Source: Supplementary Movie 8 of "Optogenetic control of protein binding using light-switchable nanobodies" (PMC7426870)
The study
The authors insert a blue-light-sensitive plant LOV domain (AsLOV2) into nanobodies, small antibody-derived binding proteins, and test whether light changes how they bind their targets in cells and in vitro.

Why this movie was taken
It is the spatial-control test of a nanobody against an endogenous protein, actin. One NIH3T3 mouse fibroblast expresses the LOV-containing actin nanobody fused to TagRFP; the grey signal shows where the nanobody is, and actin itself is not separately labelled. Imaging is by spinning-disk confocal. 450 nm light is directed to part of the cell with a micro-mirror device. The blue bar at the top marks which half is lit; no bar means no blue light. The legend says light is moved from the right half to the left half. Single panel. Frames are 20 s apart; the printed timer (hh:mm) runs 00:00 to 00:24, although the legend says 60 min. Scale bar 20 µm.

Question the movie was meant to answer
Does lighting only part of a cell change the distribution of the actin nanobody, and if so, where in the cell?

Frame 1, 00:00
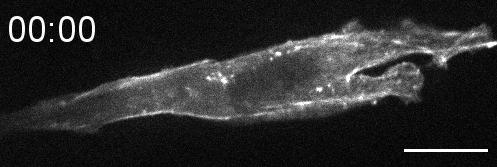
This fibroblast is framed by actin, with contractile bundles along its long edges and finer networks under the membrane and in its protrusions. The nanobody reports actin only by binding it, so each molecule is either held on actin structures or diffusing through the cytosol. In AsLOV2, blue light bonds the flavin to a cysteine and unfolds the Jα helix. In the dark this typically reverses within a minute or so. Inserted in the nanobody, that shape change could alter its grip on actin. Lighting half the cell tests whether binding shifts locally, even though free nanobody can diffuse between halves and blur the difference.

No blue light is on, so this is the dark baseline. The nanobody is already partly bound: it is concentrated along both flanks, in thin bundles, and in the ruffled, forked end, while the opposite end tapers smoothly. A substantial haze fills the cytoplasm, probably free nanobody plus unresolved fine actin and bound monomers. The dim oval in the cell body is probably the nucleus, where there is less nanobody. Bright puncta near it could be actin-coated vesicles or nanobody aggregates. Light-driven release should dim the edges and raise the haze in the lit half; stronger binding should do the reverse.

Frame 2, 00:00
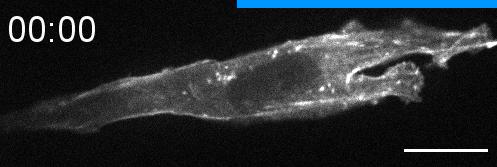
Blue light now covers the branched half of the fibroblast, including nearly all of the nucleus, and the nanobody there is already coming off actin. Within 20 s the lit cytoplasm brightens by about 10%, while actin detail gains less: the cleft rim brightens only slightly, and bundles and fine network stand out less against the haze. The cell's outline barely changes, so actin reorganization is unlikely to be the main cause.

The pattern favours release in light. Nanobody held on thin cortical actin would spread through the thicker cytoplasm, so more of it would lie in the imaged plane; tighter binding should have raised bundles above the haze. The nucleus gets no brighter, which argues against blue light simply raising TagRFP fluorescence. In the companion Movie 7, lighting the whole cell likewise raises cytosolic signal at once and leaves the nucleus unchanged. The unlit tapering half dims by about a fifth, but the background outside the cell falls equally, so this is probably an imaging change. One step is only suggestive; moving the light should reverse the bias.

Several puncta have changed position within the cytoplasm, fitting vesicle traffic better than fixed aggregates.

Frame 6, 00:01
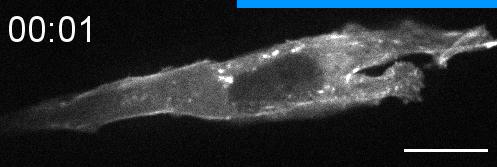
The nanobody released in the lit half is now spreading into the dark half. Over about 80 s of partial illumination the unlit cytoplasm beside the nucleus brightens by roughly 30% and evens out, and a faint arc and fine texture there fade. In the lit half, cortical streaks and the fork's network soften while total signal holds or dips slightly. Light-triggered release, followed by free diffusion across the boundary, explains both. The unlit flank edges brighten too, but by less than the haze around them, so most of what has arrived is still soluble. A small focus shift could add to the blur, but would not move signal from one half to the other.

The nucleus stays dark and stands out more sharply because the cytosol around it brightens. The fusion, at roughly 55–60 kDa, probably crosses nuclear pores slowly, so a rising cytosolic pool need not fill it quickly.

Scattered puncta gather into a tight cluster at the nuclear edge, mostly within the first 40 s, then rearrange. This is probably vesicle traffic, with no clear link to light.

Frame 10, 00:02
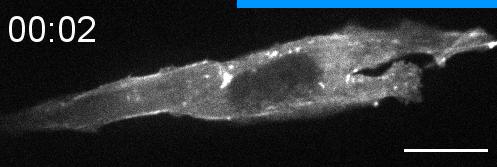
The nanobody pool keeps moving from the lit half to the dark half. Over this minute the unlit tapering region gains about 16%, in its flank bundles and its haze alike, and a small ruffle on its upper side sharpens. The lit fork loses a few per cent and its far arm about 10%, while the streaks beneath the nucleus and the fine network in the upper arm soften into haze. Probably light weakens binding there, and freed molecules diffuse across, revert in the dark and rebind actin. The dark half then acts as a sink: molecules held on its actin cannot diffuse back. Bright actin persists around the fork, so binding is at most partly lost.

Bleaching in the lit half could explain its loss, but not the matching gain in the dark half.

The perinuclear puncta merge into one compact, elongated body, probably clustering vesicles, while a new bright spot appears at the lower edge of the lit lobe. Neither clearly reflects light-controlled binding.

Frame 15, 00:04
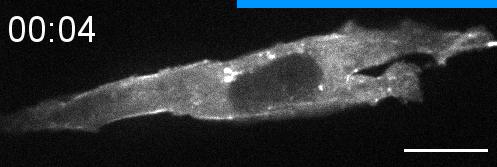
The nanobody has not reached a steady state: the dark half is still filling and the lit half still emptying. Over these 100 s the unlit tapering region gains a further 13%, flank bundles included, while the lit arm beyond the cleft loses about 15% and the lit lobe loses some fine grain. The two halves, unequal in the lit half's favour a few minutes ago, now carry about equal signal per area. That fits release in light, diffusion and capture in the dark. Transfer this slow is reasonable, since molecules must cross tens of micrometres and pause whenever they bind.

The nucleus stays depleted and its border is distinct against the brighter cytosol.

The small spike on the unlit upper flank folds down into the edge over the last 40–60 s, probably ordinary ruffle turnover. The perinuclear body breaks into several puncta and then compacts again, so it is a cluster of mobile, probably vesicular, structures rather than one merged body.

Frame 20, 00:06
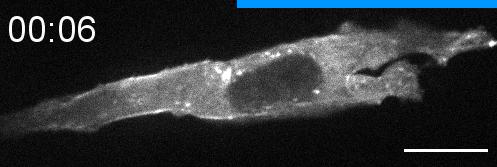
The nanobody is still accumulating in the dark half, though more slowly. Over these 100 s the unlit tapering region gains another 10% and its flank bundles brighten with it, while the lit half changes little and its cytoplasm stays smooth. Haze crosses the light boundary without a sharp step. That is reasonable if a mostly free nanobody diffuses at roughly 10 µm²/s (my estimate). It would travel some 20–30 µm into the dark half before its LOV domain reverts, given a lit-state lifetime near 55 s [PMC7427095], so a sharp border would not form even though light weakens binding. The growing imbalance therefore shows as a broad difference between halves.

The cell edge keeps remodelling under light. The lit lobe's upper margin pushes into the cleft of the fork and its lower margin forms a rounded notch, so actin there remains dynamic.

The perinuclear cluster stretches into a chain, then an arc, and compacts again with some puncta separate. In the unlit cytoplasm near the lower flank, a faint patch gives way to a distinct spot, perhaps gathering vesicles or one entering the focal plane.

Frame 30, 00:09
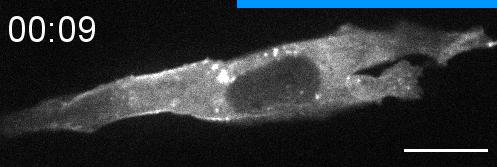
The nanobody's imbalance grows, then levels off. Over this interval the lit fork loses about 13% and its far arm about 17%, with the fine grain of the upper arm fading into haze, while the unlit tapering region gains only about 5% more. The dark half now carries roughly 1.3 times the signal per area of the lit fork, against about 0.6 when the light came on. Its flank bundles brighten little further, and the haze beside them stays high, so release and recapture are probably nearing balance. Bleaching under blue light could add to the lit loss. Moving the light would show whether the transfer reverses.

Actin at the lit edge keeps turning over: the notch under the lower lobe fills in, and a small knob on the upper margin rounds up by 00:08, then flattens within about 20–40 s, probably a ruffle or small bleb. Weakened nanobody binding therefore has not visibly stopped edge remodelling.

The perinuclear cluster loosens into separate puncta, then regathers by 00:08–00:09. A short, elongated structure in the unlit cytoplasm shifts, brightens into a clump and fades, fitting mobile vesicles or tubules passing through focus. The nucleus remains depleted, so free nanobody is still largely excluded.

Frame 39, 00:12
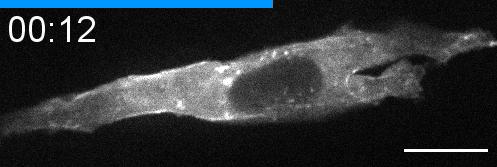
The nanobody's response reverses once light moves to the tapering half. Until about 00:12, with the forked half still lit, the imbalance between halves sits near a plateau. At the switch, the newly lit cytoplasm brightens by about 6%, and its flank bundles stand out less because the haze around them rises. The newly dark cytoplasm dims by about 8%, while the cleft rim and lower-lobe outline sharpen. Reversal with the light favours LOV-driven release over bundle tightening: nanobody probably leaves lit actin for the cytosol, while molecules in the new dark half revert and rebind thin cortical actin, much of it outside the imaged plane. These opposite, immediate steps match the first response on the other side. One frame remains weak evidence, and a smaller shift of the same kind precedes the bar's move by one frame, so the exact switching time is uncertain. The nucleus is no test here, since its lit end lies where the two bars overlap and never left the light.

The perinuclear cluster splits along the nuclear edge, beginning before the switch, consistent with ongoing vesicle traffic. The outline changes little, so actin remodelling is not needed to explain the rapid shift.

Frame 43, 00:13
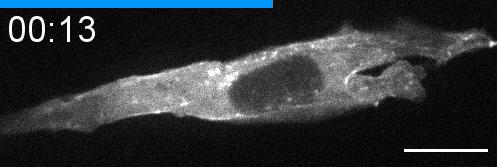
The nanobody is rebinding actin in the newly dark, forked half, and that half is now gaining protein. Over about 80 s its total signal rises by nearly a fifth and the arm's tip by more. The rim at the base of the cleft grows from separate bright spots into a continuous crescent, and streaks sharpen along the upper cortex beyond the nucleus and in the upper arm. This gradual gain fits LOV domains reverting over tens of seconds, nanobody returning to filaments, and free molecules being drawn in from the lit side. In the lit tapering half, the flank bundles fade by about a tenth but remain visible amid high haze, so release there is still in progress.

The crescent alone is not decisive: actin could be assembling or folding there, since the lobe is still remodelling and a small bright point appears at its lower notch. The broader gain favours rebinding.

The perinuclear puncta loosen into a looser, patchier group along the nuclear edge, probably continued vesicle traffic. The nucleus stays depleted.

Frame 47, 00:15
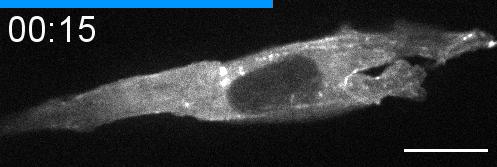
The nanobody is now leaving actin, and then the lit tapering half itself. Over about 80 s its upper flank bundle fades by nearly a fifth, from a bright, beaded line to a faint edge, the lower bundle thins, and the cytoplasm evens out into a smooth haze that itself dims by about a tenth. In the dark half, signal rises by a similar share: streaks above the nucleus and in the upper arm stand out, and small bright spots sharpen toward the arm's tip. A uniform focus drift should not soften one half while sharpening the other, nor should bleaching brighten the dark half, so this is the clearest support yet for light-weakened binding, with diffusion carrying freed molecules across. Uneven cell tilt remains possible. The flank outline persists, so bundle disassembly is not required, but actin itself is unlabelled.

The lower lobe nearly closes the remaining gap to the upper arm, and the crescent becomes irregular and branched. Actin remodelling therefore probably contributes to the signal there.

The perinuclear puncta compact into a few bright bodies against the nuclear edge, probably continuing vesicle traffic.

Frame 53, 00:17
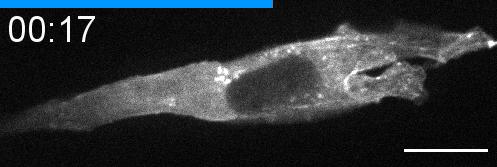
The nanobody is still draining from the lit tapering half into the dark forked half. Over this interval the lit half loses a further 12%, its upper flank falls until it hardly exceeds the surrounding haze, and the cytoplasm is smooth. In the dark half the fork gains about 7% and the far arm about 18%, the streaks of the upper cortex and arm persist, and the lower lobe's mesh looks somewhat more distinct, as expected if reverted nanobody rebinds actin and is held there. Release from the lit bundles is therefore close to complete at this resolution, while transfer between halves lags behind it, since freed molecules must still diffuse across the cell.

Actin turnover also contributes in the dark half: the crescent at the cleft base becomes a smoother arc, and a knob on the upper margin brightens and rounds, probably a small ruffle. A tiny spike briefly rises from the lit flank and flattens, so edge dynamics continue under light.

The perinuclear puncta spread along the nuclear edge and partly regather, consistent with vesicle traffic. The nucleus stays depleted.

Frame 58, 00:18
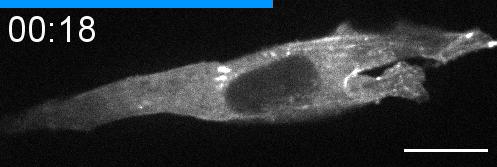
The nanobody continues to shift toward the dark half, more slowly. In the lit tapering half the haze falls by about 14% and the upper flank is barely distinguishable from it. The dark forked half roughly holds its signal, and the upper cortex beside the knob and the bright spots at the arm's tip remain distinct. Freed nanobody diffusing out of the light, reverting and being held on actin would produce this drain, because the dark half acts as a sink. The cell as a whole dims by about 7% meanwhile, so bleaching or a focus change probably accounts for part of the lit loss; the relative shift between halves is about 7%.

A bright body in the lit cytoplasm travels about 7 µm away from the nucleus in 100 s, pausing midway and moving furthest in the last 20 s, when it becomes a small point with a fainter patch behind. Such directed, stop-and-go travel suggests a motor-driven vesicle, probably on microtubules, rather than light-controlled binding. The perinuclear puncta meanwhile compact into a few bodies.

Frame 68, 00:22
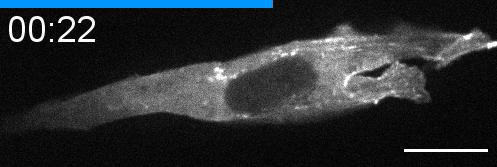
The nanobody nears its mirror-image steady state over this interval, about ten minutes after the light moved. The lit tapering half loses only about 6% more in over three minutes and remains a smooth cytosolic haze, with flank edges no brighter than the cytoplasm, so the bundles seen there in the dark do not return. The dark fork gains about 7% and its far arm about 11%, with the arm's tip bright, while the upper-cortex streaks keep the contrast they had. Continued capture by reverted nanobody fits, although local bundle assembly could add to it. A bright spot at the lower lobe's notch strengthens by about 00:19 and persists, probably a small actin-rich focus.

The motile body in the lit cytoplasm moves on outward and fades within about the first minute, probably leaving the focal plane. Puncta along the upper nuclear edge gather into a bright body by about 00:20, then spread into a row, while the neighbouring cluster loosens and regathers, consistent with continuing vesicle traffic. The nucleus stays depleted, even where lit.

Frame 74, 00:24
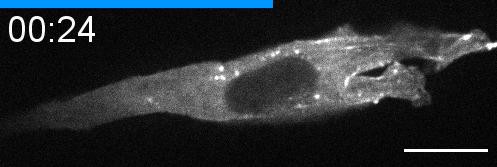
The nanobody holds its mirror-image distribution to the end of the movie. The lit tapering half stays a smooth cytosolic haze, and the last low ruffle on its upper flank flattens. In the dark half the upper-cortex streaks and the arm's tip still mark actin, while the crescent at the cleft base thins slightly, probably local remodelling. The whole cell dims a little, the lit half more, but the balance between halves hardly moves. So lighting part of the cell shifts the nanobody in two ways: it comes off actin where lit, and it collects in the dark half, where binding recovers. This remains one cell without separately labelled actin.

The clusters along the nuclear edge loosen into separate round puncta over the last minute. Another punctum appears beyond the lower nuclear edge, and one near the lit lower flank appears and jitters in place. Puncta stay bright under blue light, so the actin-coated vesicle idea now looks weaker. Endosomes or lysosomes containing the fusion are likelier, since TagRFP tolerates acid.

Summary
The LOV-actin nanobody moves between actin filaments and the cytosol, and light shifts both that balance and where in the cell the protein collects. In the dark (00:00) it marks flank bundles, a bundle beneath the nucleus and the rim of the fork. With the forked half lit (from about 00:00 to 00:12), lit cytoplasm brightens at once by about 10%, then bundles and cortical streaks soften and the lit half steadily empties: the far arm loses nearly half its signal. The unlit tapering half nearly doubles, in haze and flank bundles, and the imbalance levels off at about 00:09–00:10.

After the light moves at about 00:12, the pattern reverses. The tapering flanks sink into the haze by about 00:17, that half loses nearly half its signal by 00:24, and the fork regains signal, a crescent, cortical streaks and a bright arm tip. The likely mechanism is weakened binding in light, diffusion of freed nanobody, LOV reversion and capture on actin in the dark. Meanwhile the cell edge keeps ruffling, perinuclear puncta move and regroup, and the nucleus stays depleted.

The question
Yes: partial lighting changes where the nanobody sits. It leaves actin-rich edges and bundles in the lit half, and much of it then moves to the dark half. Signal per area in the tapering half relative to the fork rises from about 0.6 to 1.3 while the fork is lit, then falls from a peak of about 1.6 to 0.7 after the switch. A change in overall brightness cannot alter that ratio, and bleaching or one-way TagRFP photoactivation [PMC7160135] would not reverse with the light. In the companion Movie 7, whole-cell light turns the pattern smooth and darkness restores it, twice, with the nucleus unchanged at light onset.

The movie answers clearly on direction and location, but only partly on mechanism. It shows one cell, actin is unlabelled, and dark-half remodelling adds to the crescent. Diffusion blurs the border, and the two lit zones overlap by about 8 µm under the nucleus. The timer agrees with 74 frames at 20 s; the legend's 60 min does not fit this file.

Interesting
1. Transfer between halves is slower than release. The balance between halves changes with a time constant of about 4–5 minutes, flank contrast after the switch with about 2.5 minutes, and texture under whole-cell light in Movie 7 with about 1.5–2 minutes. Diffusion over tens of micrometres, slowed by rebinding, could explain the lag. Moderate confidence. Test with FRAP in each state and slow- or fast-cycling LOV mutants.

2. The dark half gains more haze than bound signal: between 00:00 and 00:12 its cytoplasm roughly doubles while its upper flank rises by about 60%. Actin sites may be filling, or arriving molecules may still be in the lit state. Low to moderate confidence. Test at lower expression, or with light confined further from the boundary.

3. Perinuclear puncta stay bright under light, and one body travelled about 7 µm in stop-and-go steps at 00:17–00:18. They are probably vesicles, perhaps lysosomes or autophagosomes holding fusion protein that no longer exchanges with the cytosol. Moderate confidence that they are vesicles, low on identity. Test with LAMP1 or LC3 markers, nocodazole, and TagRFP alone.

4. The bundle beneath the nucleus recovers only weakly by 00:24, while the fork recovers well. One end lies where the lit zones overlap and never goes dark, so nearby light probably keeps supplying photoactivated nanobody; in Movie 7 a bundle beneath the nucleus reappears in the dark. Disassembly or focus could contribute. Low confidence. Test with a spectrally separate, light-insensitive actin label, and a final period with the whole cell dark.

